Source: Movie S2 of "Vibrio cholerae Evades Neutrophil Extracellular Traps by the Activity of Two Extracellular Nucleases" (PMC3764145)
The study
The authors examine how the cholera bacterium and neutrophils affect each other. Neutrophils can release neutrophil extracellular traps (NETs), which are decondensed chromatin carrying antimicrobial proteins. The authors test what part, if any, two secreted bacterial DNA-cutting enzymes, Dns (an endonuclease) and Xds (an exonuclease), play in this interaction.

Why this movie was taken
It follows individual cells live, alongside plate-based measurements of DNA outside cells. Neutrophils from the blood of healthy volunteers were seeded in a glass-bottomed dish with V. cholerae lacking both enzymes (ΔdnsΔxds), 4 bacteria per neutrophil at the start. A companion movie shows wild-type bacteria. Green is Sytox Green, a dye that cannot enter intact cells, so it marks only DNA that is outside cells or not enclosed by an intact membrane. The grey image appears to be transmitted light. Single panel, 40x objective, one frame every 5 min for about 8 h; clock (h:min) at upper left. No scale bar.

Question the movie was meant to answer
Does the Sytox Green signal change over time when neutrophils are kept with this mutant, and if so when, where and how?

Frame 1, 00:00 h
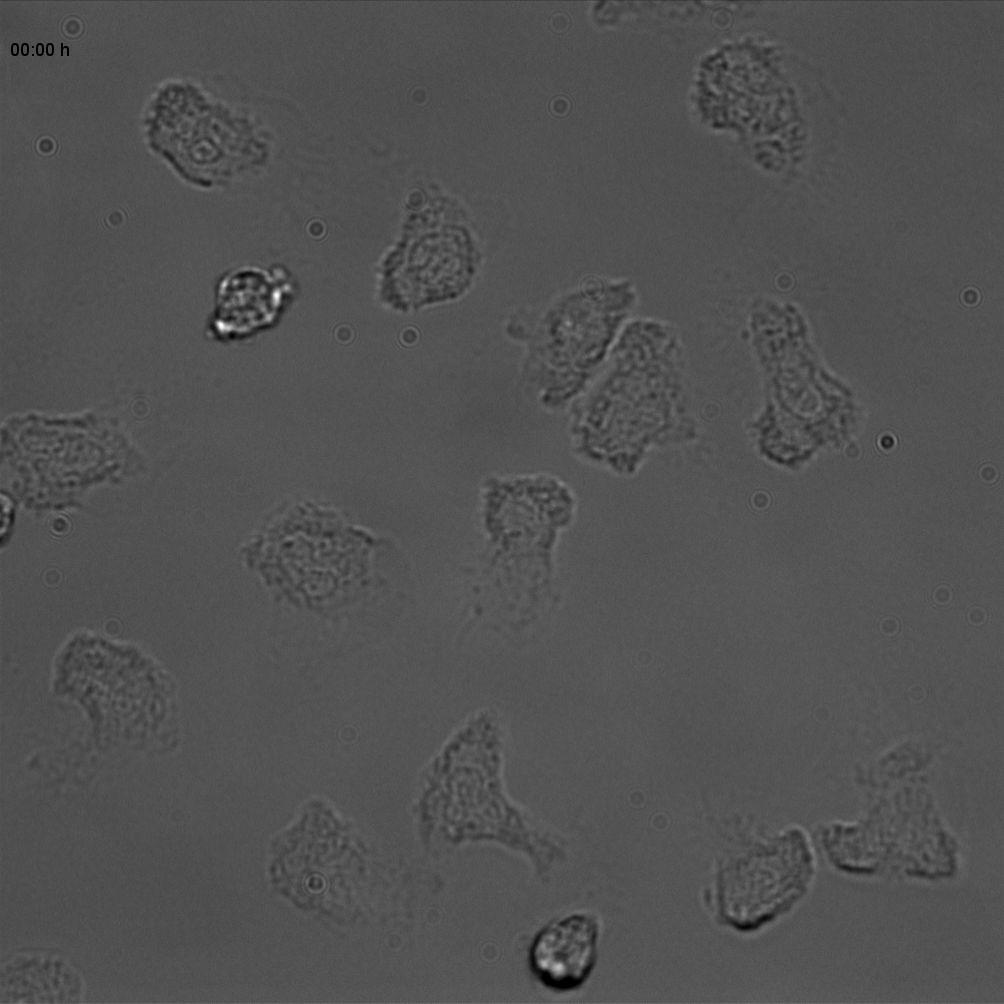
Human neutrophils have settled on the glass and are in their adherent, crawling state, with their DNA still enclosed by intact membranes. Most are flattened and granular, and several are polarised, with a broad front and a thin trailing region or faint fibres behind, the form neutrophils take when they migrate by pushing actin forward and detaching at the rear. Two or three remain compact and refractile, so they are probably weakly attached or contracted. No cell or surrounding space shows Sytox Green signal, so no exposed DNA is detectable at the start.

Neutrophils normally kill bacteria by engulfing them and by releasing antimicrobial granule contents and oxidants. In other work, strong stimulation also leads them, typically over hours, to decondense their chromatin and expel it as a NET, which can trap microbes. *V. cholerae* can secrete Dns and Xds, which cut DNA; this mutant lacks both, so any released chromatin should escape digestion by these two enzymes. The movie therefore tests whether DNA appears and how long it persists. Sytox alone cannot separate a NET from a leaky dying cell, so the shape of the signal will matter: a spreading cloud or a confined nucleus. I cannot identify individual bacteria with confidence here.

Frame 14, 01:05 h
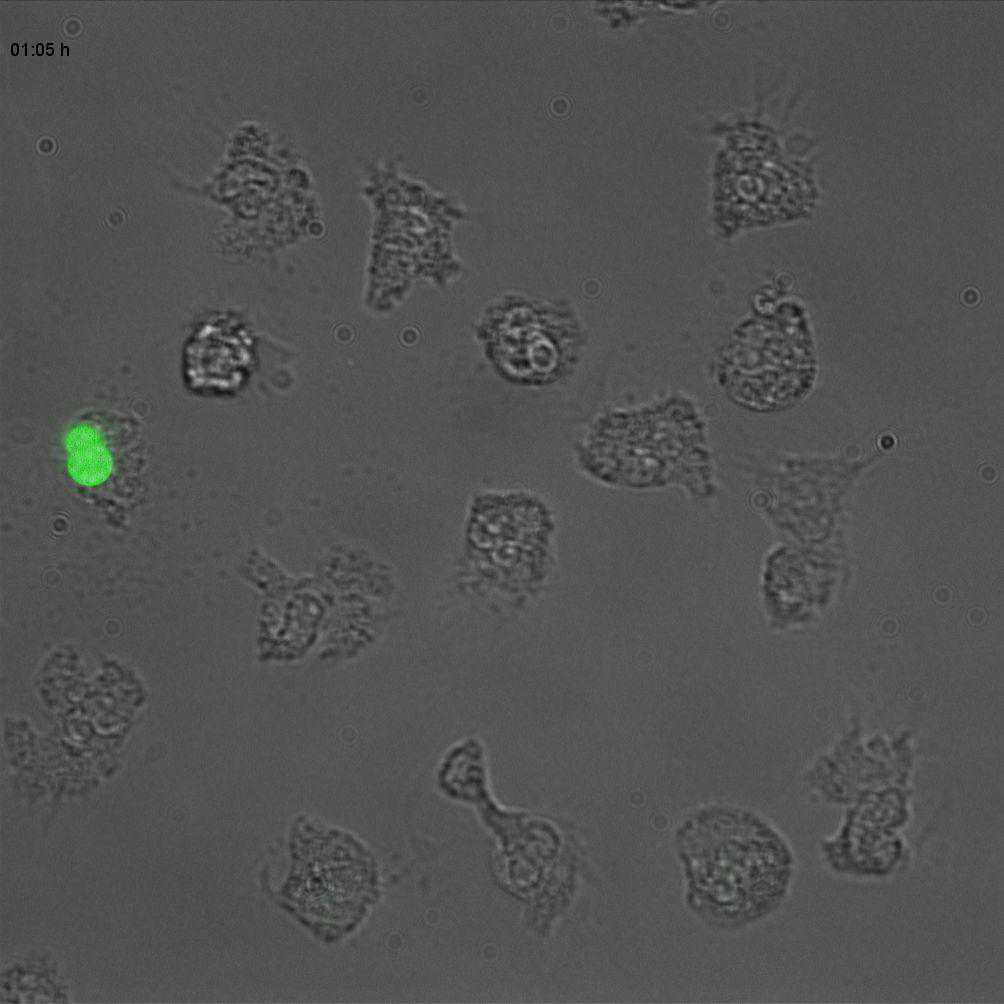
One neutrophil has lost its membrane barrier, exposing the first DNA of the movie, while its neighbours still exclude most or all of the dye. This cell, at the left edge, was still Sytox-negative at 00:40, when it pushed out a clear, rounded bleb while a process linked it to the refractile neutrophil beside it. Sytox faintly stained its nucleus at 00:45 and strongly by 00:50, so the barrier failed within minutes, soon after the blebbing. At 01:05 the DNA forms two smooth, swollen lobes beside the granular cell body, not a cloud. The stained area has grown since 00:50, which fits loosening chromatin as well as continuing dye entry, possibly an early step toward a NET, but chromatin release is not yet shown. Fine particles appeared around it by 00:45; they could be spilled cell contents or bacteria.

The other neutrophils respond too: many have contracted, with spiky retraction fibres, constricted bodies and clear round compartments. Those compartments may be phagosomes, swollen vacuoles or nuclear lobes made visible by rounding. Two lower cells, and a third on the right that has rounded into a smooth disc, carry barely detectable Sytox specks, too weak to interpret.

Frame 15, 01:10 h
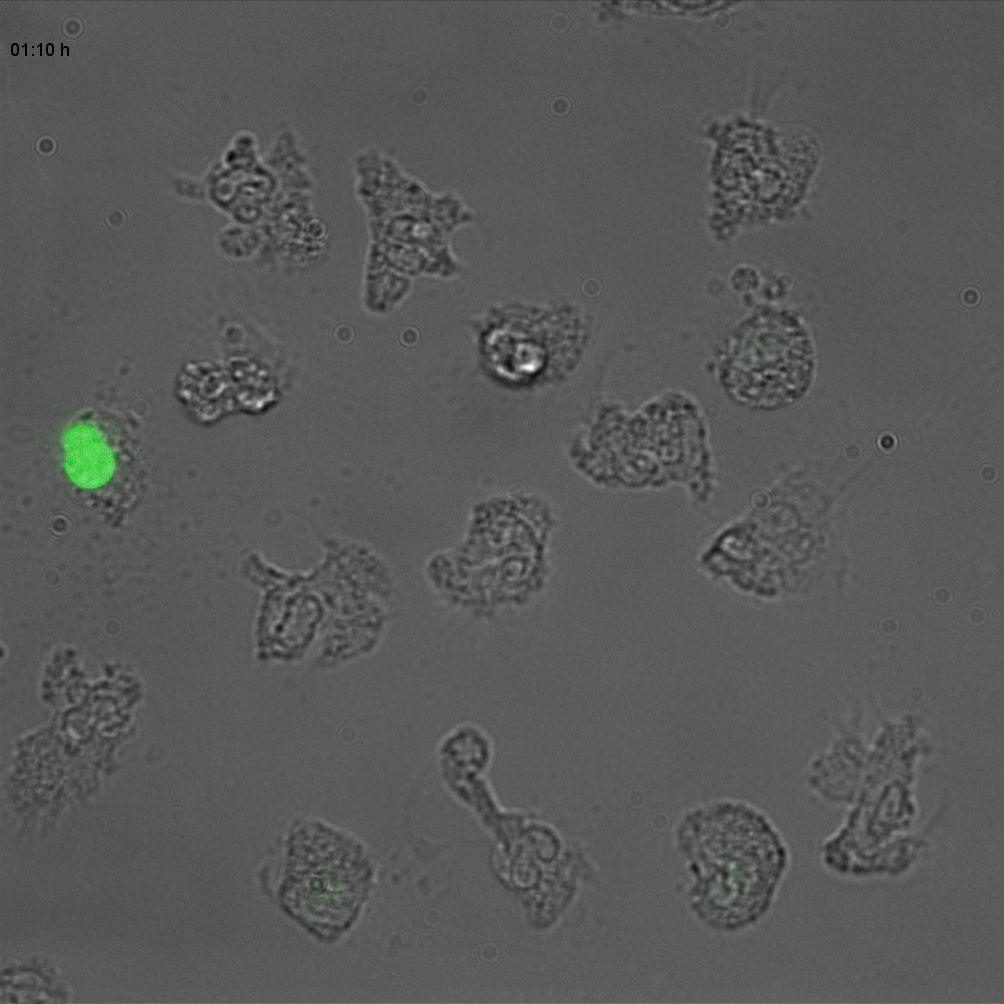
The permeable neutrophil is still holding its chromatin together, while its neighbours remain mechanically active. Over these five minutes its two Sytox-bright lobes swelled slightly and the cleft between them became shallower. This fits chromatin loosening and the lobes merging, but the DNA keeps a smooth edge beside the cell body and no cloud has spread, so a NET is still not shown.

The other cells are mostly reshaping rather than dying. The compact, refractile neutrophil next to the permeable one changed from a round body into two joined lobes, and the upper-left cell put out rounded protrusions. Such fast changes probably reflect actomyosin contraction squeezing cytoplasm into places where the cortex is weak. They could be vigorous motility or early injury, and both cells still exclude Sytox. The faint specks persist in the two lower cells, with a similar trace in the rounded cell on the right that carries small blebs. These could mark early dye leakage, but remain near background.

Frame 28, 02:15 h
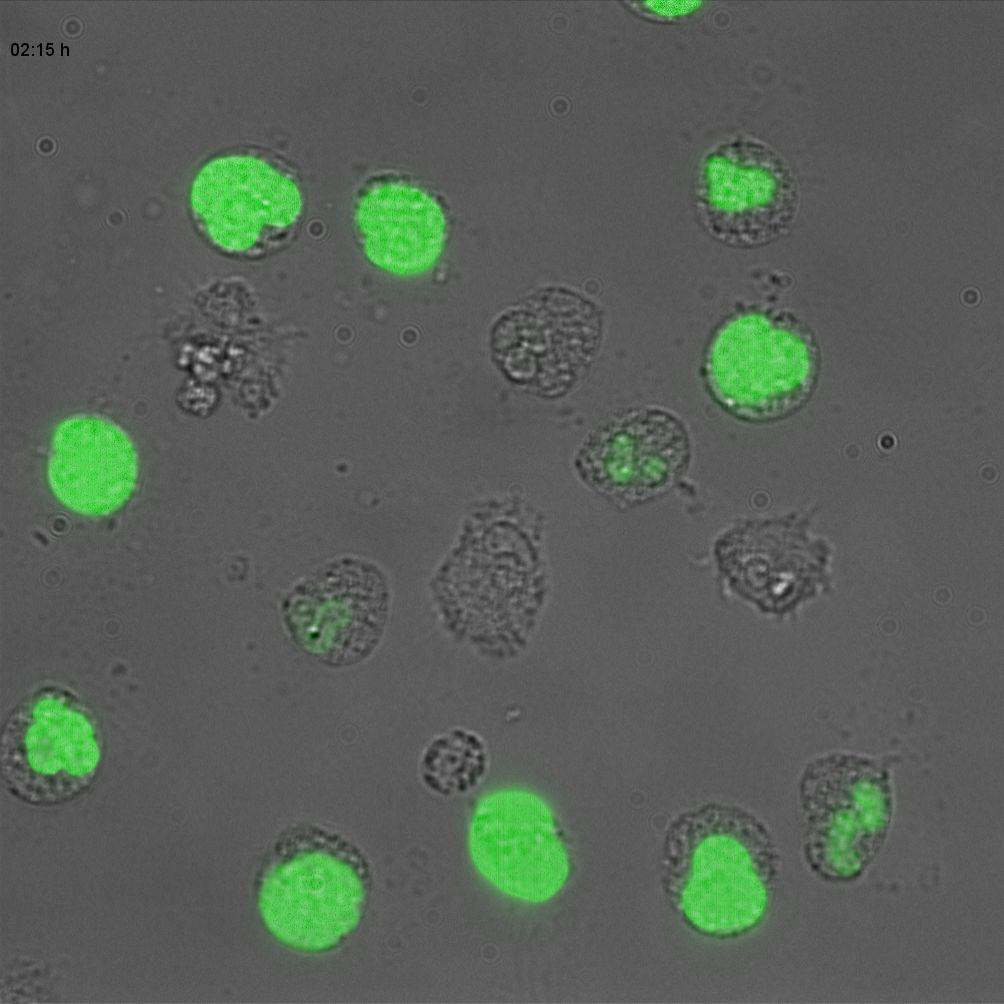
Most neutrophils have now stopped crawling and lost their membrane barrier, so the death begun by one cell has spread through the population at staggered times. The order repeats: the upper-left cell pulled in its protrusions and became a smooth disc by 01:20, took up faint Sytox by 01:30, showed bright lobed DNA by 01:55, then its nucleus expanded and the lobes blurred together. In two cells the dye entered the clear, rounded compartments that were already outlined, so those compartments were nuclear lobes rather than phagosomes. The three cells with near-background traces at 01:10 also brightened, so those traces were early leakage. The rise over tens of minutes probably combines gradual dye entry with loosening chromatin.

Chromatin swelling can be fast: in one lower cell, two stained lobes at 02:00 merged and filled the cell by 02:15. The first cell's DNA also fills nearly the whole cell but has plateaued with a smooth edge. This resembles chromatin decondensation before NET release in other work, although toxin-induced lysis could also swell nuclei; no cloud has escaped. The lower cell's tethered lobe pinched off by about 01:40 and stays Sytox-negative, probably as a nucleus-free fragment. Short dark rods, probably *V. cholerae*, come to lie beside the first dead cell from about 01:50. A few neutrophils, including the refractile, still-reshaping one, exclude dye.

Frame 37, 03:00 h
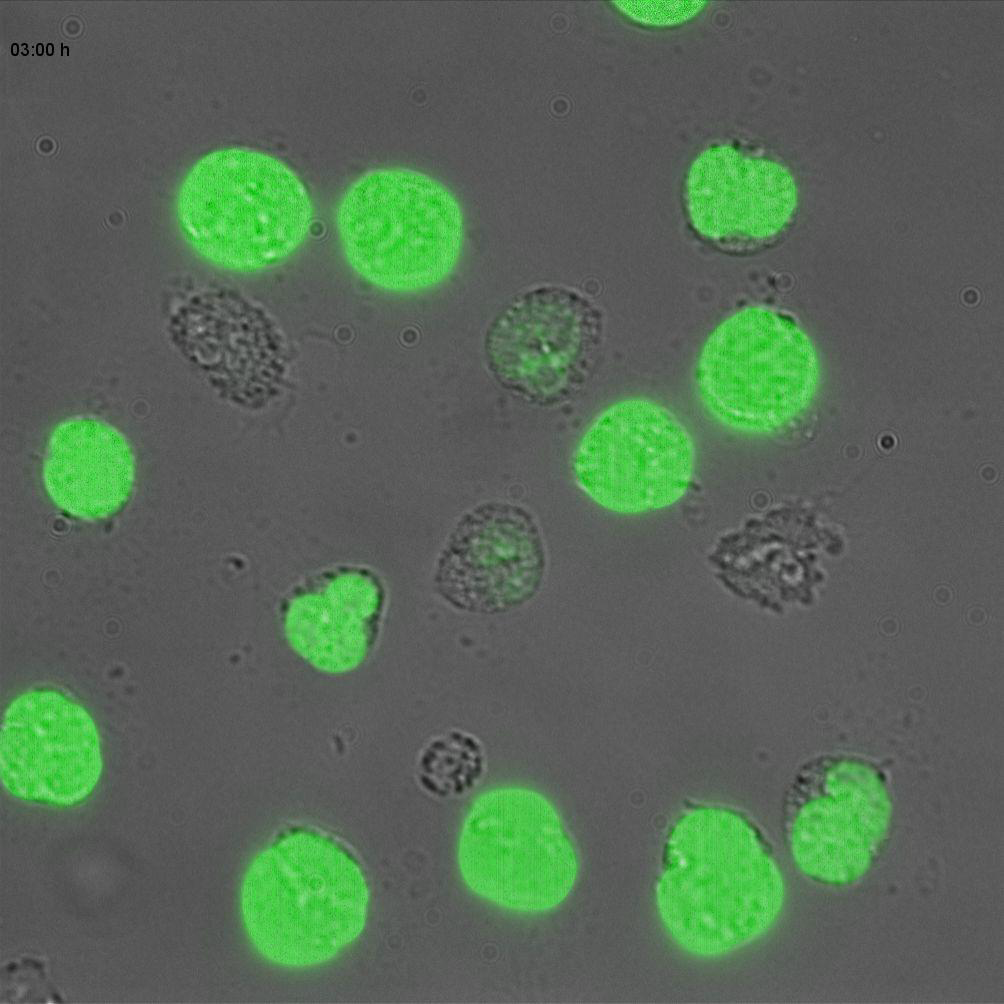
The permeable neutrophils are now loosening their chromatin until it fills the cell, and the sequence is clear in one central cell. Its separate nuclear lobes stained faintly at 02:15, brightened by 02:30, merged around 02:45–02:50 and filled the cell by 03:00. The nuclear envelope has probably failed, letting chromatin mix with cytoplasm. Here dye entered while the lobes were still distinct, whereas in chemically induced NET formation chromatin expands to fill the cell before the membrane ruptures (PMC6138659). An early membrane leak, perhaps toxin-driven, therefore remains plausible. The two upper cells' DNA discs now exceed their earlier outlines, suggesting whole-cell swelling, although glare may exaggerate this.

Two more central neutrophils are leaking slowly while their nuclei loosen. In one, two outlined lobes stained weakly by 02:30; its nucleus then swelled while still dim, and by 03:00 it has pushed the granules into a crescent at one side. In the other, a folded nucleus visible until 02:30 lost its outline as the cell rounded at 02:40, when diffuse staining first appeared. The formerly refractile cell and its spiky counterpart still reshape and exclude all but a trace of dye. The first cell's DNA remains compact and smooth-edged, so no cell has clearly cast a NET.

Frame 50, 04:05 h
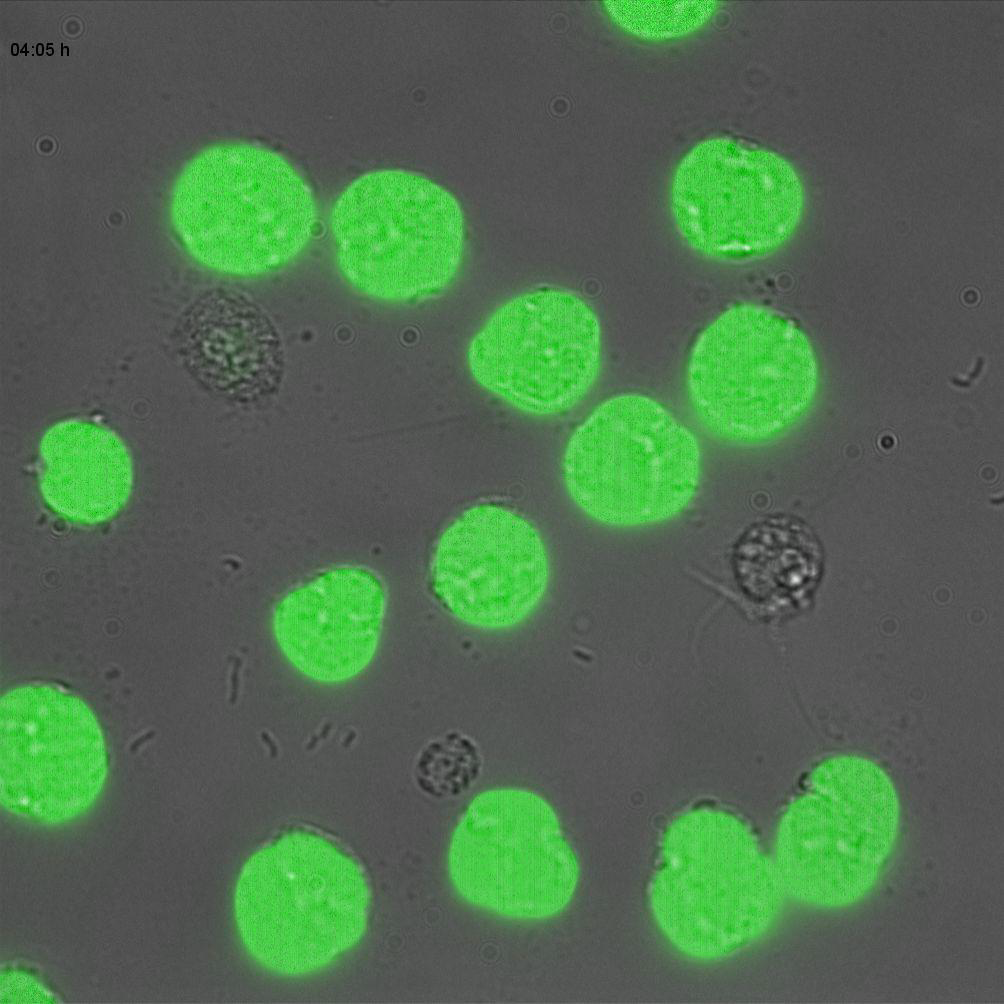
Nearly all the neutrophils are now permeable, with chromatin filling the cell, while *V. cholerae* persists outside them. The two central cells that stained faintly at 03:00 followed a different timing from the earlier lobed cell: their nuclei swelled through most of the cell while only dimly stained, then one brightened sharply between 03:15 and 03:20 and the other gradually until about 03:45. Their chromatin had probably loosened before the membrane failed fully, closer to induced NET formation in other work. Because the first of them had leaked a little dye while still lobed, one process with the membrane failing at different stages could explain both timings.

The two motile holdouts are also faltering. The spiky cell kept extending and withdrawing long processes until 04:00, then rounded up over retraction fibres, still excluding Sytox. The other stained faintly around a still-lobed nucleus from about 03:45, put out protrusions at 03:55, then rounded.

Curved rods, some joined end to end, now lie between the cells; one joined pair lengthened between 03:40 and 04:00, so bacteria are probably growing and dividing outside phagosomes. The small detached fragment stays Sytox-negative, supporting its lack of a nucleus. DNA remains smooth-edged and cell-sized, with no clear NET cloud.

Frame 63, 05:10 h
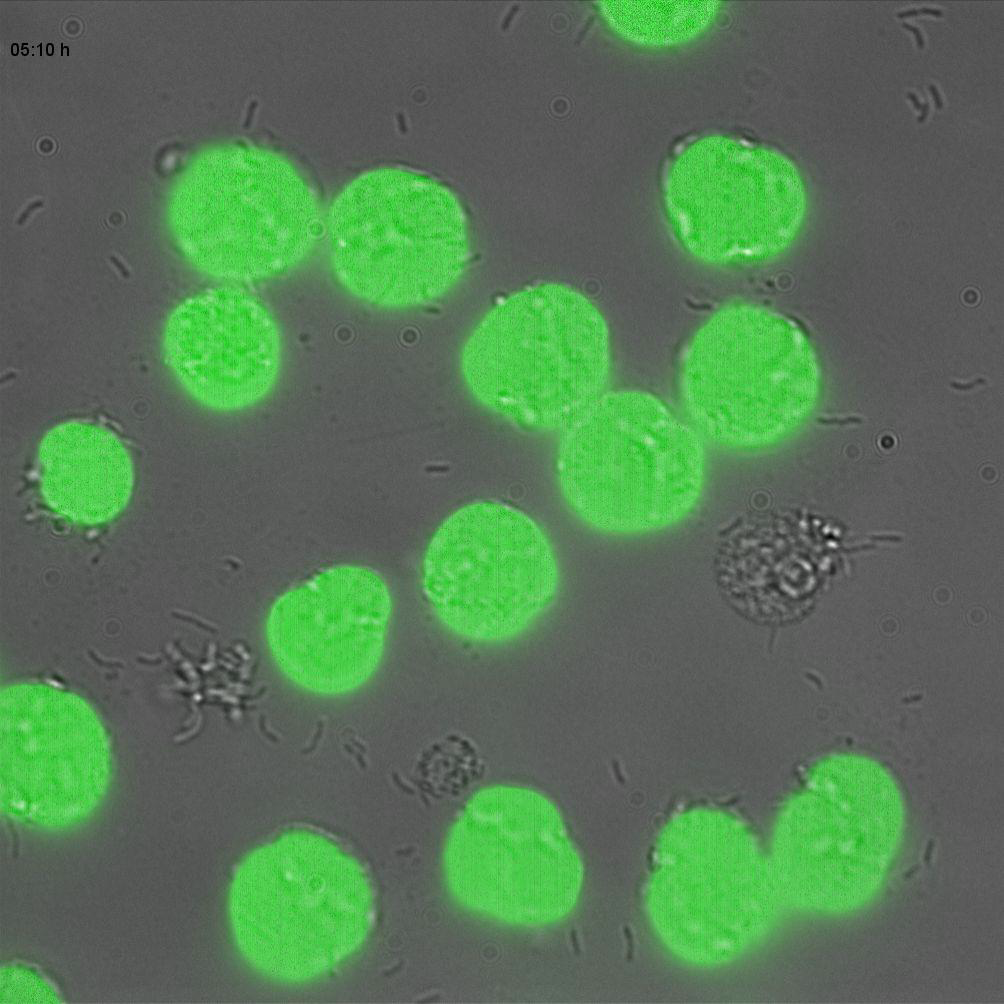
The second-to-last intact neutrophil has now ruptured, after its nucleus had lost its lobes. In this upper-left cell the nuclear outline visible at 03:55 had faded by 04:25, and the irregular cell edge became a smooth disc by 04:30, probably as its cytoskeleton came apart. It stayed dim until 05:00; at 05:05 Sytox was bright through most of the cell, and it fills it by 05:10. No separate bright lobes were seen, so chromatin had probably spread through the cell about half an hour before the membrane failed.

The last holdout was still spreading thin veils at 04:20, then drew them in and became a broader granular body. Three linked round compartments stood out in it at 04:30–04:40; they are probably its nuclear lobes, like the compartments that stained in other cells, though vacuoles remain possible. It still excludes Sytox, with rods gathered at its edge.

*V. cholerae* is thriving: rods and joined pairs are now common, and several lie against dead cells, notably the first to die. A bacterial cluster that appeared between 04:20 and 04:25 probably settled from suspension; it lacks visible Sytox, so NET trapping is not shown.

The older DNA bodies persist, some slightly larger, without dispersing. That fits the missing nucleases, but needs the wild-type comparison.

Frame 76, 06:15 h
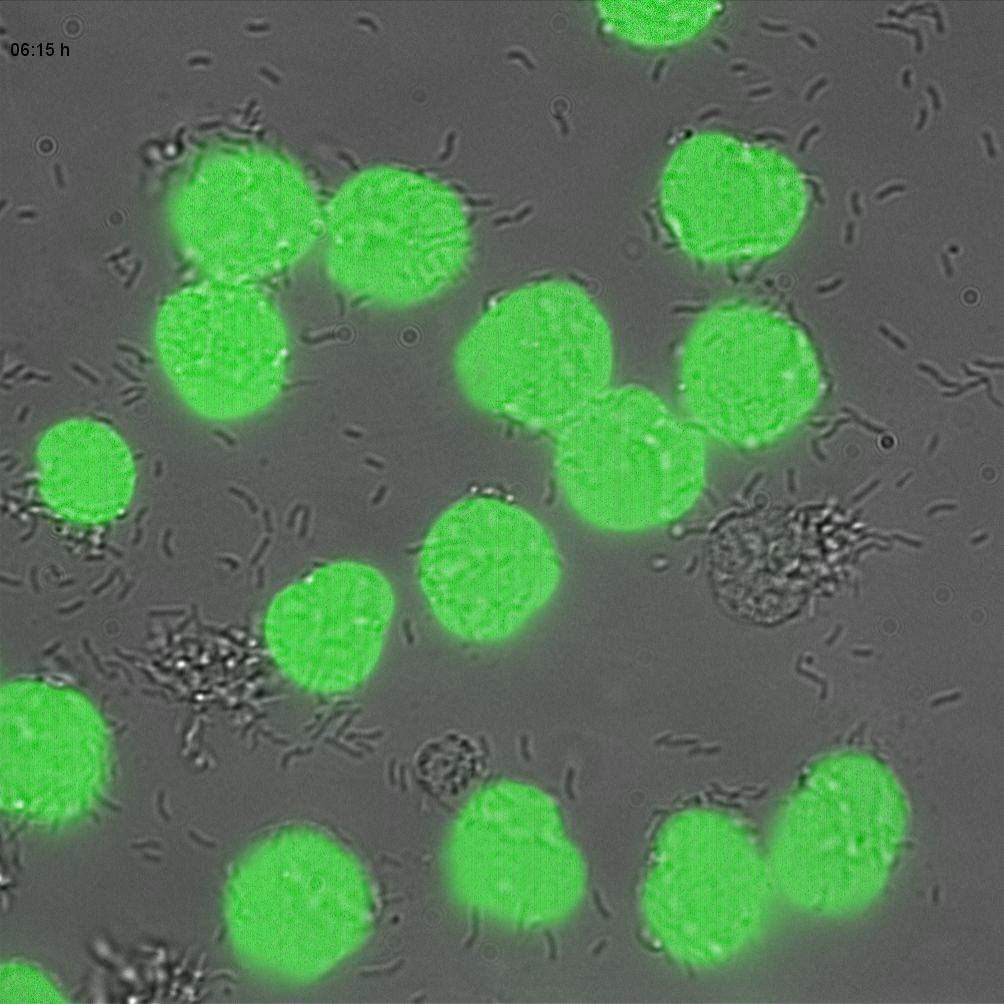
*V. cholerae* is now in an outgrowth phase, with almost no neutrophil left that can restrain it. Visible rods rose more than threefold in about an hour, many as joined, dividing pairs or short chains, although settling and attachment probably add to the count. The extracellular cluster expanded steadily until it reached a neighbouring dead cell. Another near the lower edge appeared within ten minutes, too fast for growth, so it probably drifted in. Rods also line the dead cells, perhaps held by adhesive chromatin or membrane, but they remain dye-negative, so contact has not visibly permeabilised them.

The newest permeable neutrophil swelled after rupture, its DNA body gaining about a quarter in area, probably as chromatin and cell contents hydrated. The older DNA bodies persist almost unchanged, with no spreading NET cloud.

The last Sytox-negative neutrophil stopped extending processes while bacteria accumulated along one side. Its distinct round compartment, probably a nuclear lobe, disappeared between about 06:00 and 06:15, so its chromatin may be loosening while the membrane still holds, as in the cell that ruptured before it. Excluding dye therefore no longer means it is active.

